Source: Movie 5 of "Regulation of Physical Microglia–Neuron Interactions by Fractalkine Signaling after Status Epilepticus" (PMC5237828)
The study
The authors use two-photon time-lapse imaging of mouse cortex, in acute brain slices and in living mice, to study how microglia, the brain's resident immune cells, move their processes and physically interact with neurons, and which signals affect this in conditions linked to seizures.

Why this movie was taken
It tests the cytokine interleukin-1β (IL-1β), 30 ng/mL recombinant mouse protein, applied to a slice through the bath. The slice is from a CX3CR1-GFP/+ mouse (one copy of the fractalkine receptor gene replaced by GFP), so microglia are green; neurons are not labelled. Single panel. The methods give stacks of 15 planes, 3 µm apart, every minute for slices; frames are probably projections of these. The printed clock reads hours:minutes, 00:00 to 01:10 (70 min, 71 frames). The label "IL-1B" is absent in the first frame and present in the last; the exact time of addition is not stated. White arrows were added by the authors. Scale bar 25 µm.

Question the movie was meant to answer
Does IL-1β change the behaviour of microglial processes, and if so how, where and when?

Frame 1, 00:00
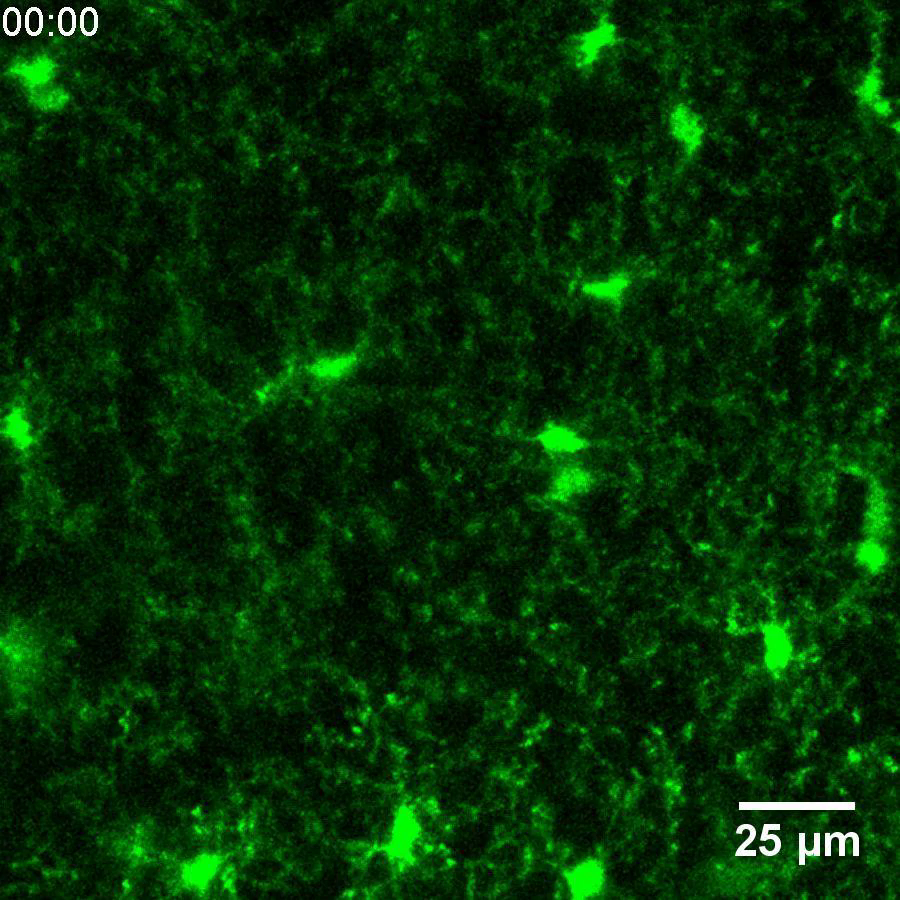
Microglia tile this slice of cortex as separate small somata, mostly tens of micrometres apart, each surrounded by thin branched processes. GFP made from one CX3CR1 allele fills them, and the other allele still supplies the fractalkine receptor. Neurons, astrocytes and vessels are present but unlabelled, and some of the dark gaps in the mesh probably hold neuronal cell bodies.

In healthy brain, microglial somata stay nearly still while actin-driven processes extend and retract over minutes, sampling the neighbourhood. ATP and ADP from damaged or very active cells steer those processes, largely through the receptor P2Y12. IL-1β, a cytokine that rises with seizures, is the test here. It could act on microglia directly through IL-1 receptors, or indirectly by making neurons or glia release a second signal such as ATP. Either might alter process speed, direction or convergence.

No IL-1β label is shown yet, so this is probably baseline. The microglia look ramified: fine processes spread diffusely between compact or slightly elongated somata, with no obvious shared focus where tips converge. The somewhat patchy mesh may reflect cell depth as well as arbor density. Slicing itself injures tissue, so these cells may not be fully resting, and a single frame cannot show motility.

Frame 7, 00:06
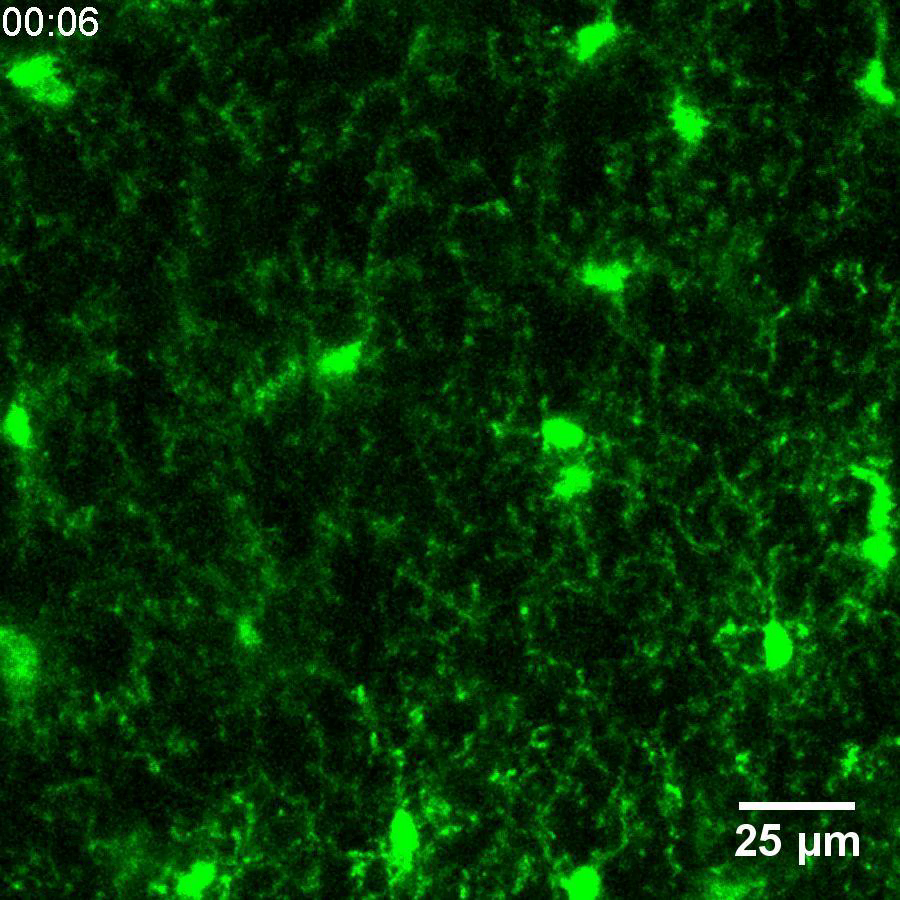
Microglia keep surveying without a shared target: over six minutes their somata hold position while fine processes change shape. The clearest case is the cell at the lower right, whose hooked branch beside the soma shortens into a compact tuft while a branch on its upper side becomes straighter and longer. Remodelling this local, within minutes, fits actin assembling in some branches and disassembling in others, which lets a stationary cell sample new neuropil.

Not all the apparent growth is real. Several dim somata brighten gradually together, and a small body emerges at lower left, along with thin branches between cells. GFP synthesis is too slow for this, and such widely spaced cells are unlikely to swell in step, so the tissue is probably shifting slightly in depth and bringing them into the imaged volume.

No processes from different cells converge on a common point. With IL-1β still unlabelled, this is probably baseline motility, against which any later directed movement can be judged.

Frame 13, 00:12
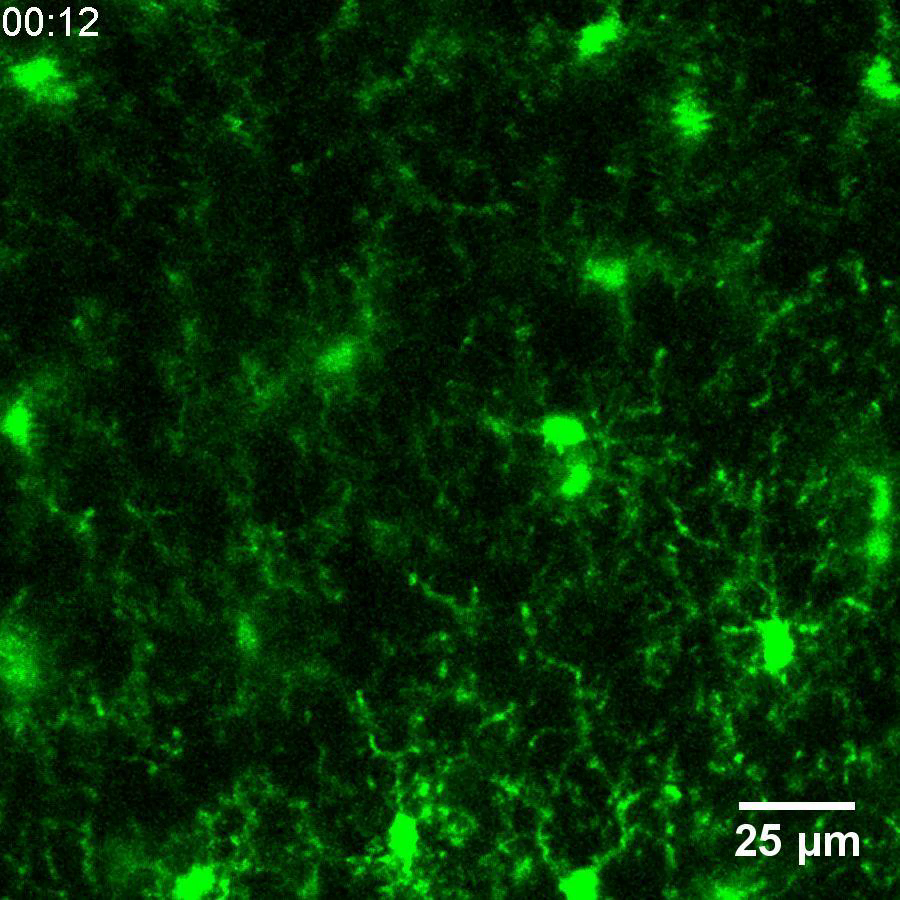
Microglia are still surveying locally rather than responding together. Somata stay in place while the lower-right cell reshapes its proximal arbor: within about two minutes the tuft on one flank straightens into a thin arm, and the rounded swelling on the opposite flank later becomes slender. Such uneven remodelling within one cell fits local actin turnover. Its upper process also appears longer, mostly in the last two minutes.

That lengthening is uncertain, because the imaged depth is probably still shifting. The elongated cell at the right edge fades and loses its hooked end, and a soma left of centre dims, while long branches between the lower cells sharpen into view. Opposite changes in separate cells suggest tissue moving through the volume, not a general loss of processes or GFP.

Tips from different cells still share no target, and IL-1β remains unlabelled. The clearer branches therefore cannot yet be read as a cytokine response.

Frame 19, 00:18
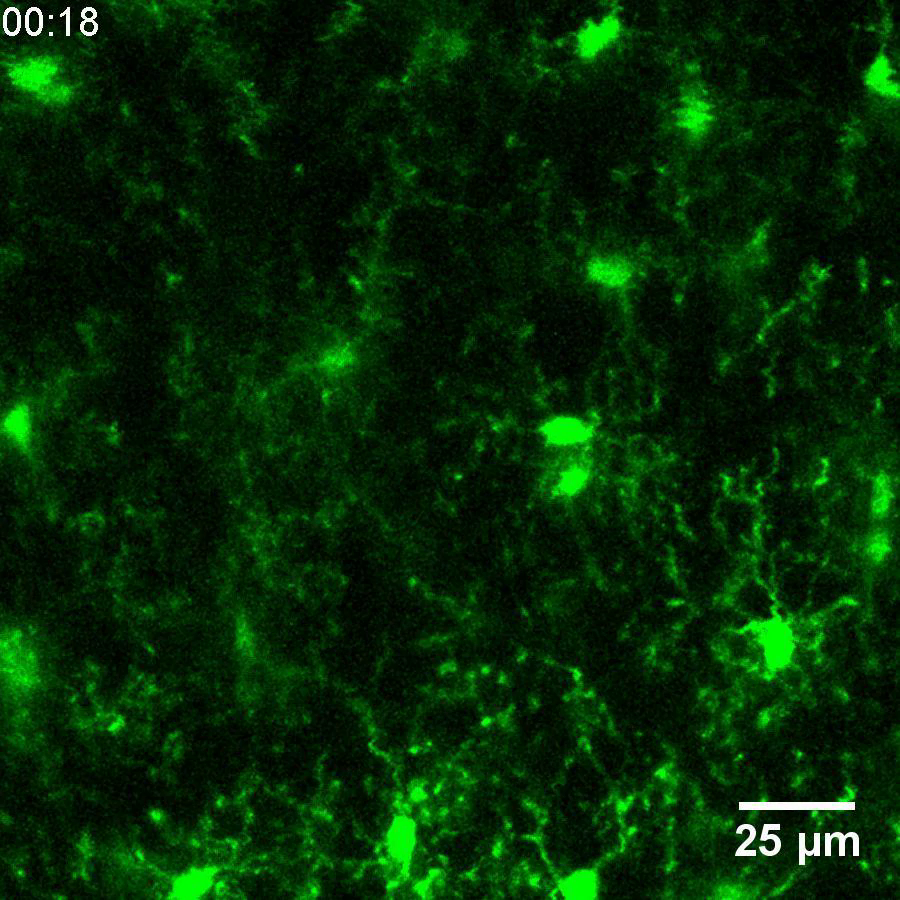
Microglia continue to redistribute their processes locally, again with no shared target. The lower-right cell shows it best: the arm on its left flank shortens into a hook, while on the right a continuous process now links the soma to what had looked like a separate fragment. That process may have grown, or an existing branch may have come into the imaged volume. The main upper process looks straight and solid at about 00:15 to 00:16, then wavy by 00:17 to 00:18, while short side branches at its far end become clearer. A cell gaining and losing branches at once fits local actin turnover rather than overall arbor growth.

The upper cell of the central pair loses its long, upturned branch from view, and a branch below the pair also fades. Retraction is possible, but a continuing depth shift could do the same.

Somata stay put, and small bulbous tips among the lower cells remain scattered. With IL-1β still unlabelled, this is probably still baseline surveillance.

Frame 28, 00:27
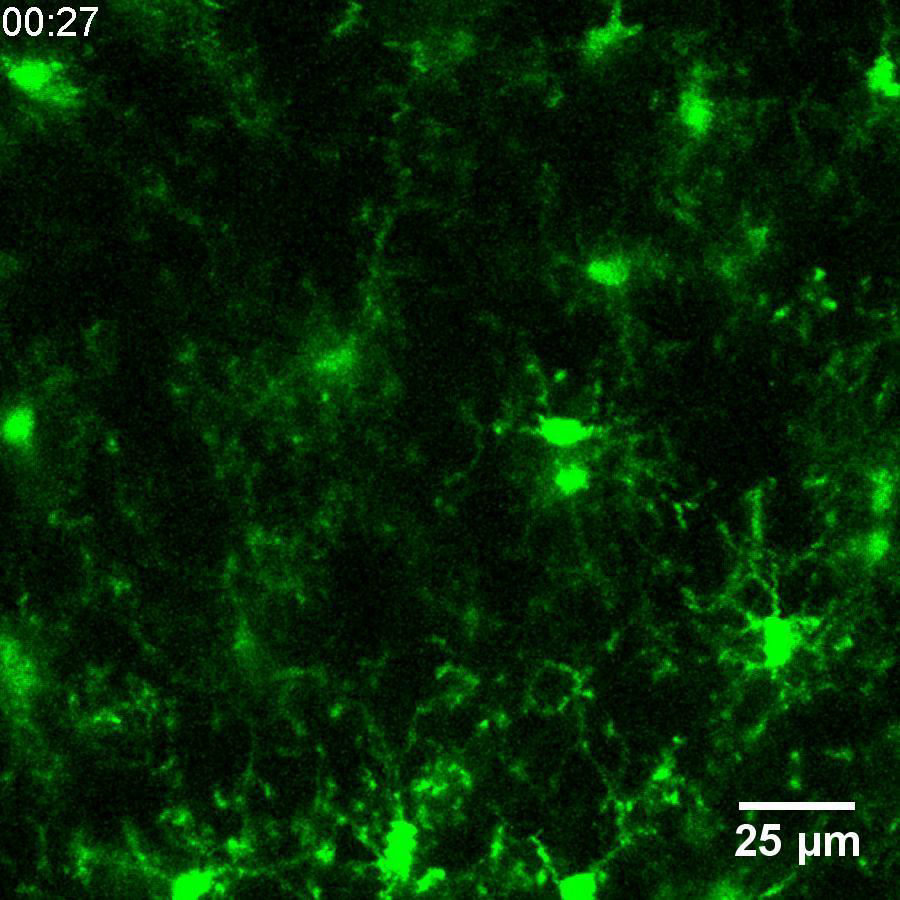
Microglia remain in surveillance mode, extending and withdrawing branches within the same arbor while their somata stay put. The lower-right cell opens the loop at the end of its upper arbor by about 00:22. The loop's left limb then shortens, while the neighbouring branch ends as a thicker, straighter process. Its long right-hand process gives way to several short arms near the soma. This is the mixed gain and loss expected from local actin turnover.

Elsewhere, a process reaching up from the bottom-edge cell hooks at its tip, and by 00:27 outlines a ring roughly 12 µm across. That would fit a small cell body, so it may be skirting an unlabelled neuron, but one frame cannot establish contact. The upper cell of the central pair shows new upward branches from about 00:24.

A long branch at upper right breaks into dots, and the top soma dims as its branches sharpen; depth shift could explain both. Tips still share no common target, and IL-1β is still unlabelled.

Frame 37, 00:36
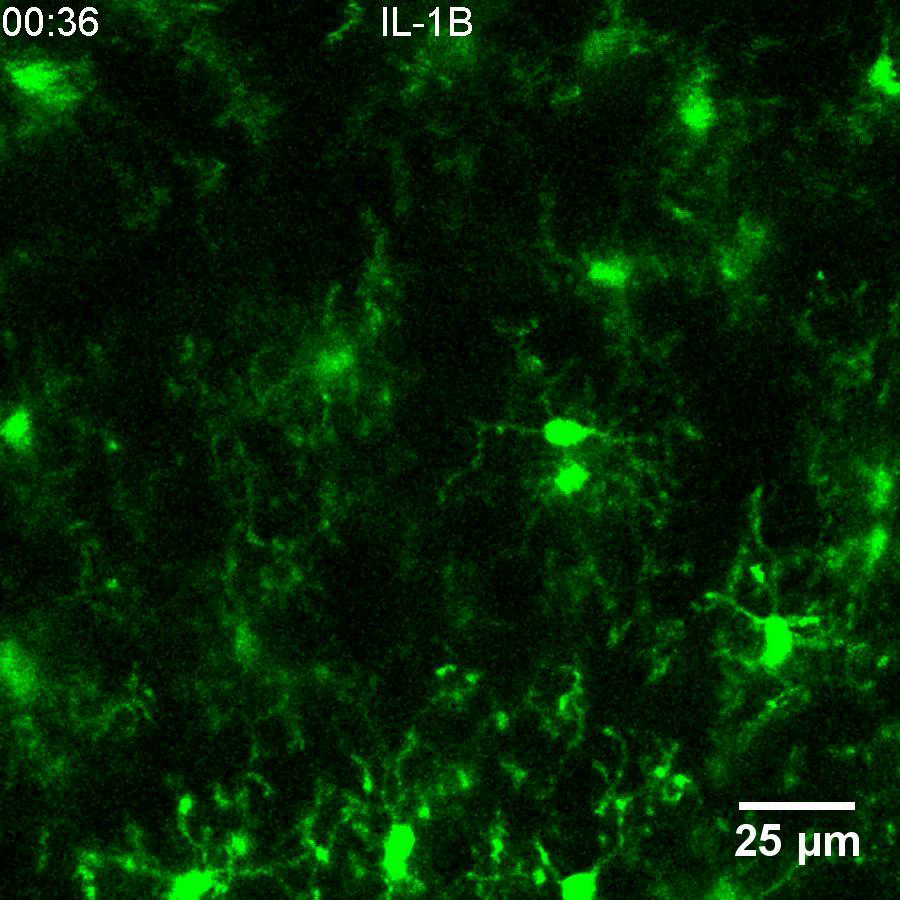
IL-1β is now marked as present, first seen at 00:31, but in these first five minutes the microglia show no shared directed response. Their somata stay put and tips from different cells share no target. The drug must still wash in and penetrate the slice, and any second signal would need time to build up.

The lower-right cell remodels most. Its upper process gathers into a swelling partway along, already forming at 00:30 and compact by 00:33, while the link to the soma thins. Its left arm becomes a thick, smooth branch with a hooked end by 00:36, as fine twigs around the soma become sparser. This could be consolidation into fewer, stouter branches, but the swelling began before the label, and depth shift could hide twigs.

The ring noted at 00:27 loses its left side by 00:30, and its remaining arc then folds into a compact tuft, so any wrapping of a neuron was brief. Among the upper-right cells a faint GFP-filled patch, visible before the label, roughly triples in area from 00:28 to 00:36; a deeper cell entering the volume is the likeliest cause.

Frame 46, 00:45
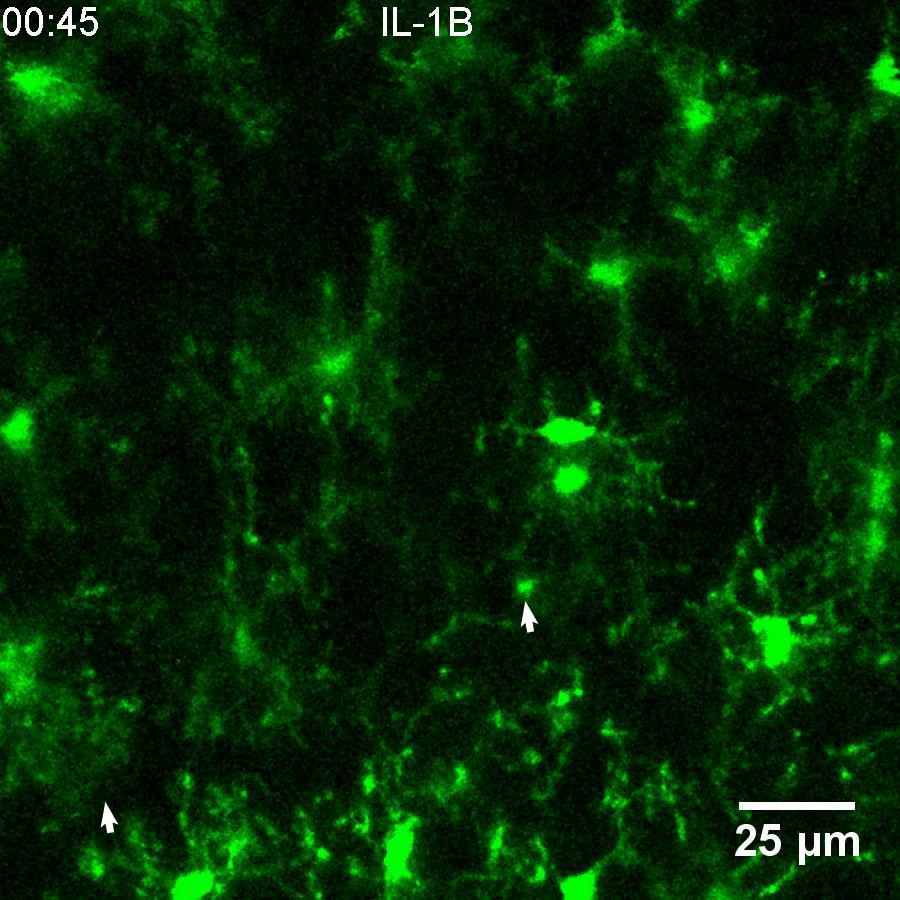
Microglia now make their first directed response: fine processes below the central pair advance away from it and gather at one point. Their leading edge moves about 6 µm from 00:39 to 00:42, near 2 µm/min. GFP at the end point then rises about eightfold from its 00:40 level, giving a bright spot a few micrometres across by 00:45. The spot is first distinct at 00:42, about eleven minutes after the IL-1β label; the authors' arrow marks the site from 00:39. A front that travels and ends in a spot fits tips converging on a local cue, perhaps ATP from a neuron, better than a depth shift, which should not sweep in one direction. The lower cell of the pair is the nearest source. A thin branch from below also points there, but its continuity is unclear.

A second front starts at lower left. From about 00:42 a diffuse sheet spreads from GFP-filled processes beside the left-edge cell toward the second arrow, present from 00:44, and is about halfway there by 00:45.

Elsewhere the upper central cell loses its long left branch while its right side extends, so ordinary remodelling continues. The lower-right cell's thick arm thins and twigs reappear, weakening the idea of consolidation.

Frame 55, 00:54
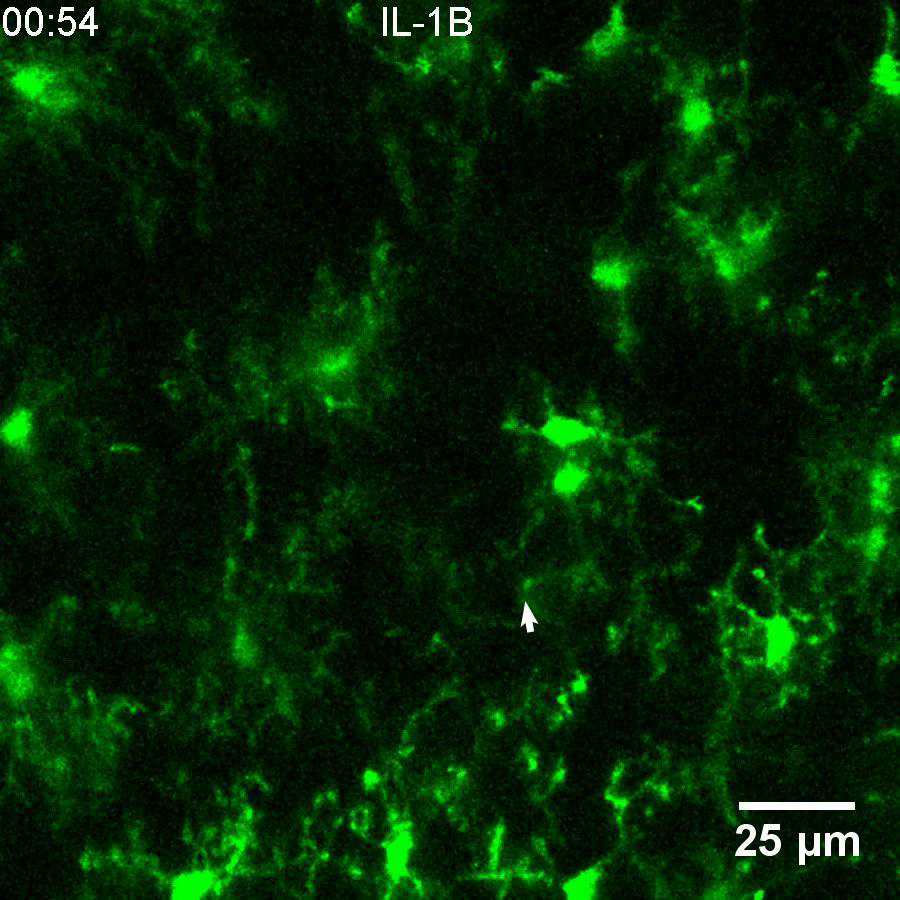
Two gatherings of microglial processes now overlap. Below the central pair the focus stays bright from 00:45 to 00:53, then loses about half its signal within a minute, leaving a fainter trace in place at 00:54. The rest of the field shows no jump at that moment, so loosening or withdrawal of the tips is plausible, as when a brief cue such as ATP is cleared; a local shift out of focus is still possible. The strand from the pair remains near the site, but the branch from below fades while the focus persists, which weakens the case for two contributing cells.

At lower left the diffuse sheet completes its advance. It covers about 20 µm in nine to ten minutes, again near 2 µm/min, and condenses just above the arrow by 00:49 to 00:52, where GFP reaches nearly three times its earlier level. It remains a streaked patch, not a compact spot, probably because its processes are too fine or too deep to resolve. The same pace at two separate places suggests many processes extending toward local targets.

The lower-left arrow is gone by 00:54 while much of the patch remains. A tuft below the first focus consolidates by 00:50, then fragments. Any IL-1β effect so far is local, not slice-wide.

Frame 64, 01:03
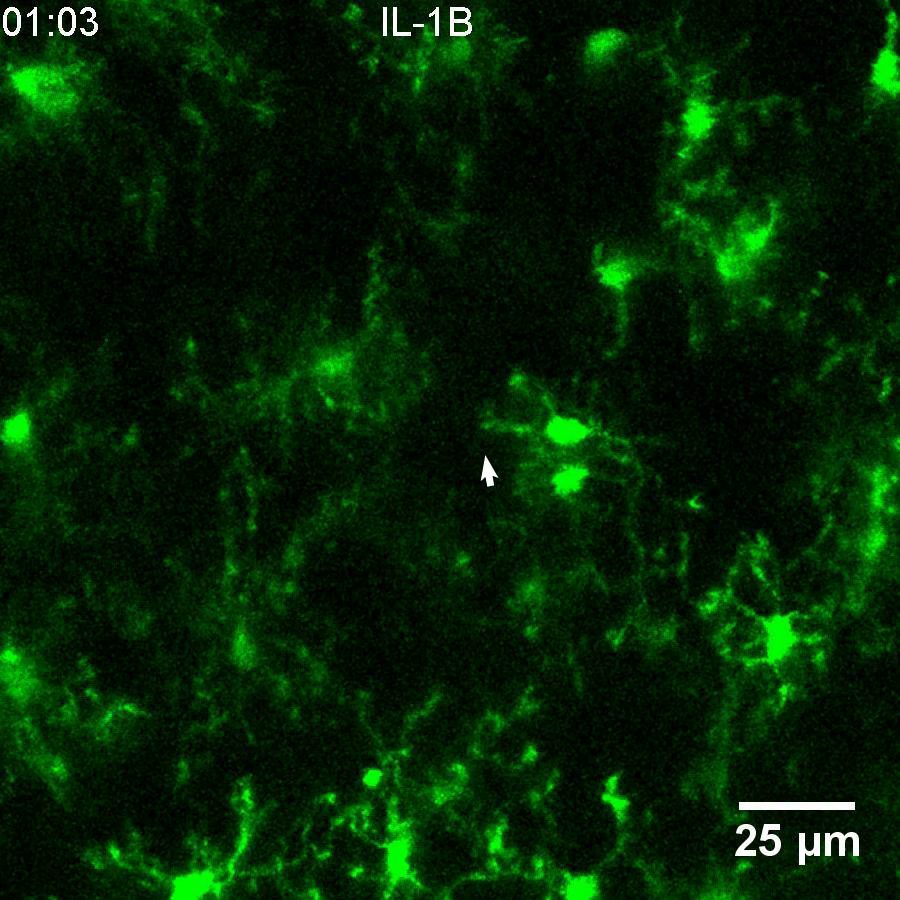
Microglia of the central pair begin a third directed advance. From about 01:00 a sheet of fine processes leaves the side of the pair that faces the authors' new arrow, present from 00:59. It moves at about 2 µm/min into almost GFP-free neuropil, and its edge is roughly 10 µm out by 01:03. The sheet fills the angle between both somata, so either cell or both may supply it. Meanwhile the upper cell's short, thick left branch thins and reaches about 5 µm farther, with a bulb-tipped branch above it. Nothing has yet gathered at the arrow.

The earlier gatherings end differently. Below the pair a diffuse patch persists from about 00:57 and does not return to its earlier darkness, so some process material stays or lies slightly out of focus. The lower-left patch fades back to its starting level by about 01:03, fitting dispersal of its processes.

In the lower-right cell, an inner bulb-tipped branch lengthens while the outer branch shortens, so their ends nearly meet by about 01:01. The tuft below the first site disappears by 01:02, and a looped branch from the bottom-edge cell collapses toward a club. At upper right a soma-sized, two-lobed GFP body keeps enlarging in place; it is probably a deeper cell coming into the volume, though processes piled on a target could look similar.

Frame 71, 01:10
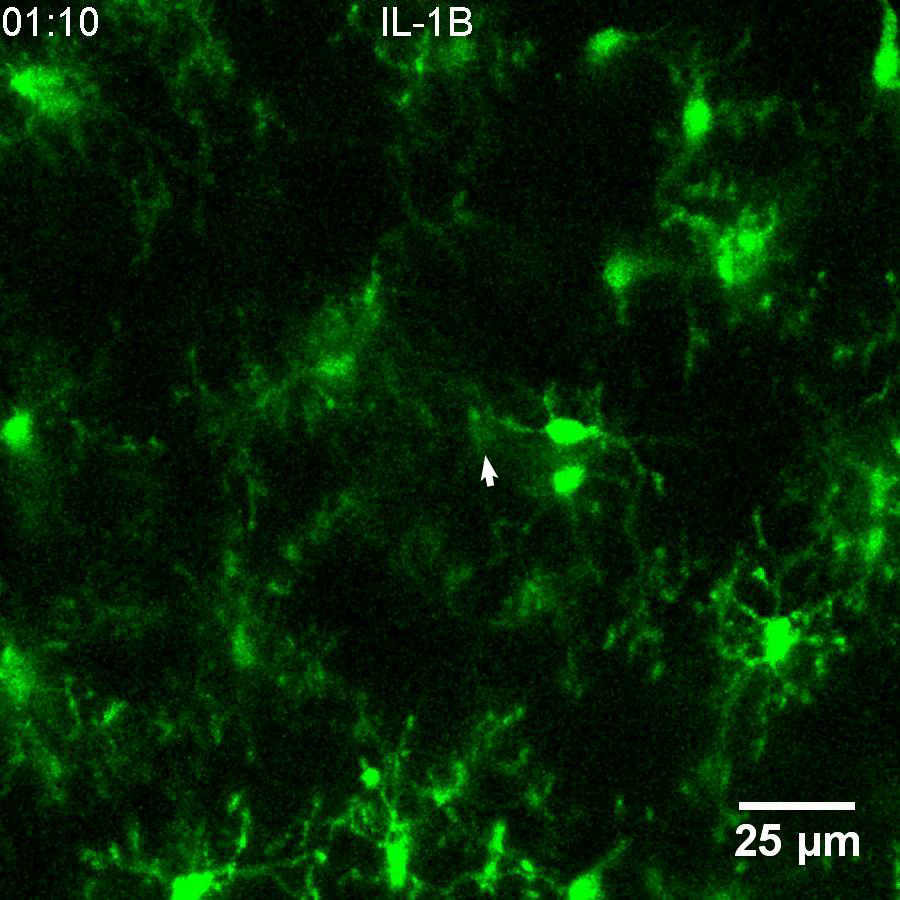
Microglial processes from the central pair now reach the arrowed site and gather there. The leading edge covers roughly 15 to 20 µm from about 01:00 to 01:08, still near 2 µm/min, and GFP at the site rises about sixfold over that time, peaking at 01:08. Nearer the pair the sheet dims after 01:05, so the material moves outward as a band instead of simply brightening everywhere, which argues against a depth shift. The upper cell's left tip condenses first, into a small spot at 01:05 to 01:06 separated from its branch; the arriving sheet then merges with it as a diffuse patch that is still present at 01:10. A local attractant such as ATP could draw both, but no cue is imaged, and the lower cell's share is unresolved.

In the lower-right cell, the nearly meeting tips separate again, leaving a compact bulb on the inner branch and a straight fragment beyond. The bottom-edge cell's club holds until about 01:08 and is gone by 01:10, fitting quick final retraction.

Somata stay put and most arbors remain ramified 39 minutes after the label. IL-1β is therefore followed by local, directed gatherings of processes, not slice-wide migration, though without an untreated slice the cause is not proven.

